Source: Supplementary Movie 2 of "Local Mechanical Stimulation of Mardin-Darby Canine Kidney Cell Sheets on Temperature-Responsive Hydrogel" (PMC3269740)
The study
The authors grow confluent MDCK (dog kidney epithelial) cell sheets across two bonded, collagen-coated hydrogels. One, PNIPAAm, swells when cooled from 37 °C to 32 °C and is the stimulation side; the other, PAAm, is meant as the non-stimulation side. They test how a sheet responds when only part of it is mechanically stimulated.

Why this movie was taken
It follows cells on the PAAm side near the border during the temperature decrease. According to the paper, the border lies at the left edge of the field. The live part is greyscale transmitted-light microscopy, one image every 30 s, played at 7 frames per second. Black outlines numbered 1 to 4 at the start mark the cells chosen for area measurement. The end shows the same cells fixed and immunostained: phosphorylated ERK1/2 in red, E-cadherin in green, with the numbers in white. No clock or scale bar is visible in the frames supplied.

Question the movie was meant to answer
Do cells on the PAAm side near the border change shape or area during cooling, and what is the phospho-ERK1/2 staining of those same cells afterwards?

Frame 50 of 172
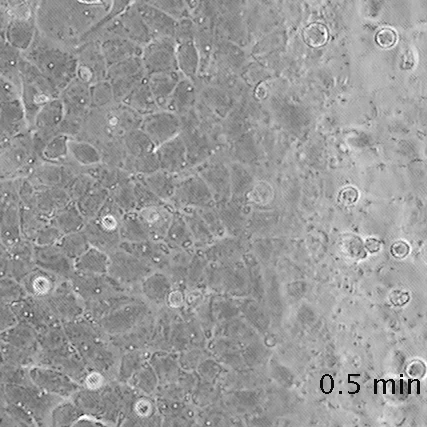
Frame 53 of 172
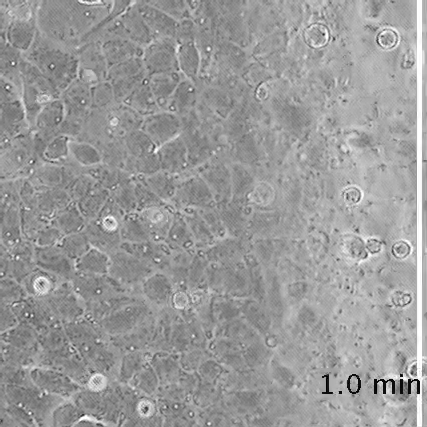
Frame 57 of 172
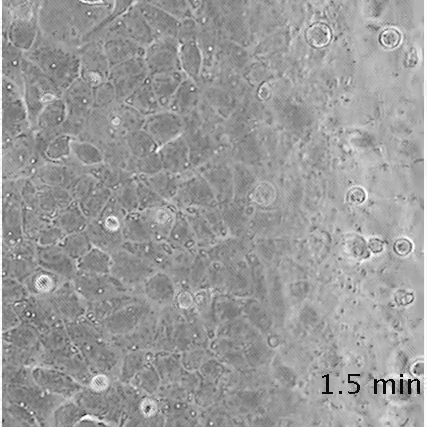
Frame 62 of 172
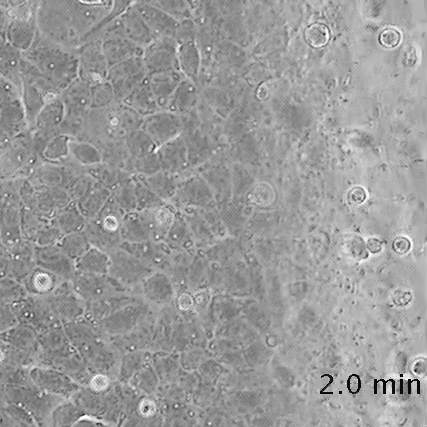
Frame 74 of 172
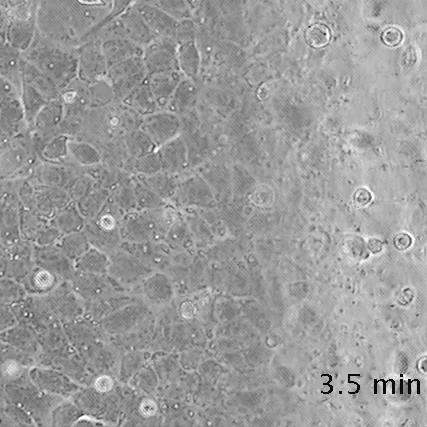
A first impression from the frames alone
The supposedly unstimulated substrate stretches along one axis, evenly across the field. Tracked texture and cell edges lengthen perpendicular to the border to about 2.8% by 9.5 min, against about 0.3% parallel to it. The strain does not fade with distance, and the probable hole lengthens too. A pull relayed only through E-cadherin junctions should weaken away from the border and should not stretch bare gel. The simplest inference is that the PAAm, or its surface, deforms under the cells, so the non-stimulated side is not mechanically neutral. This affects any claim that ERK activity here was relayed from cell to cell.

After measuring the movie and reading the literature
The "unstretched" gel stretches about 3% one way
In one filmed sheet, cells on the supposedly unstimulated gel moved apart by almost 3% at right angles to the gel border and hardly at all along it, across the whole view, which suggests (but was not tested with beads) that the gel beneath them was being stretched directly.

Whether the gel itself moved cannot be tested here: the PAAm has no tracked beads and there is no cooled control. What follows is one sheet in one movie.

The authors use the PAAm half of a bonded gel as a place where cells feel nothing directly, so that ERK activity there must have been passed on by neighbours. This movie is their check that those cells do not deform. They do, slightly. By 9.5 min, 16 of 16 blocks of the field have lengthened at right angles to the border, each more than along it. The overall strain is 2.77% (CI 2.71-2.82) against 0.28%. A separate tracker on 799 dots gives 2.74% and 0.29%. The PNIPAAm movie gives larger, two-axis swelling, so the one-axis pattern is not built into the method.

The first reader's sides need correcting. Figure 7A is a mirror image of the movie, so the border lies at the right and the bare-looking patch on the far side. Seven dots inside that patch also separate, by 2.6 ± 0.6%, which is suggestive only. 'Does not fade' holds at 5 min (thirds 1.25, 1.18, 1.34%) but not quite at the end: 2.2% far, 3.0% near.

Rescaling is unlikely: a fixed image hatch stays put, and an artificial 2.8% stretch moves it clearly. Frame shifts cannot make a gradient. Tilt would need about 13°. Sharpness on the far side shows no trend, but it drops 15-21% in strips nearer the border by the end, so some height change there may inflate the late excess. Some local patch fits also gave low values, 0.4 and 1.25%.

I put stretching of the gel surface at about 70%. A slab 0.3 mm thick and loosely held would deform over about the width of this field. Bending of the slab would fit the one-axis pattern; that is a guess. A pull relayed only by the cells should be patchier and fade more, but is not excluded.

The paper partly anticipates this, admitting slight, mostly vertical deformation near the border and none beyond 100 µm. Its Figure 2 error bars and Figure 7E scatter cannot resolve 3%. By my rough scale, the far third lies beyond 100 µm.

That local actuation strains neighbouring gel is known (PMC10498418). New is only its size and direction on this 'neutral' side. Stretch can trigger ERK waves in MDCK cells according to later work (PMC8548211), but nothing here links this strain to ERK, and few NIH 3T3 cells responded on PAAm (Figure 6D).

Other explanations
1) Rescaling of frames: about 2%. The diagonal hatch stays at 0.2912 cycles/px in frames 47 and 128; stretching frame 47 by 2.8% artificially moves it to 0.2832, so the test can see the effect. Caveat: the hatch could have been added at encoding.
2) Drift or hand registration: cannot create a gradient. It does erase absolute displacement, so which end moved is unknown.
3) Surface tilt changing the projection: about 5%. It needs about 13.5° and tens of µm of depth. Sharpness in the left three strips fluctuates without a sustained trend (8.65-10.06 at the start, 8.78-11.37 at the end, 7.8 at lowest). Against me: strips 4-6, nearer the border, lose about 15-21% of sharpness by 9.5 min, so some late tilt or height change near the border is likely and may add to the late excess there. Depth of field is not given.
4) Pull relayed only through the cell sheet: about 15%. The far third lengthens nearly as much as the near third until 5 min and still 2.2% at the end. Not excluded without gel beads.
5) Free thermal swelling of PAAm: about 5%; should be isotropic, measured ratio about 10:1.
6) Part of the field is PNIPAAm: possible for the bright right band (Figure 7C puts the border inside the box), not for the left third.

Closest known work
PMC10498418 (opened passages), nearest for the principle: in a light-actuated hydrogel, beads show gel outside the actuated spot is strained, falling with distance, with in-plane motion greatest away from the stimulus. Differs: other gel and geometry, no epithelial relay claim.

PMC3269740 (source, opened): concedes small, mainly-z PAAm deformation near the border and denies it beyond 100 µm.

PMC8548211 (opened passages): states, citing Hino 2020, that MDCK ERK waves are induced by mechanical stretch from leader cells, and studies the EGFR ligands the waves need. It makes stretch a plausible ERK input in MDCK but does not test 2-3% substrate strain.

Abstracts only: PMC4750031, PMC9918905 (PNIPAAm bilayers bend); PMC8077938 (cells interacting through substrate deformation).

Left as new: the measured one-axis strain on this composite's nominally neutral side. Ten searches in an open subset found no prior re-analysis.

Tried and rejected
Loose rings and a rod of debris as non-stretching rulers: local affine errors of several percent, inconclusive. Single-patch fits: noisy, 0.4-4.7%; track-based fits preferred but the low values are reported. White padding bars as evidence of rescaling: they come and go without steps in strain. Border-at-left: rejected on the mirror match with Figure 7A. The stained frame was not used for strain, being rotated, cropped and fixed. My first wording that focus on the far side simply held was too strong and omitted the sharpness loss nearer the border; corrected.

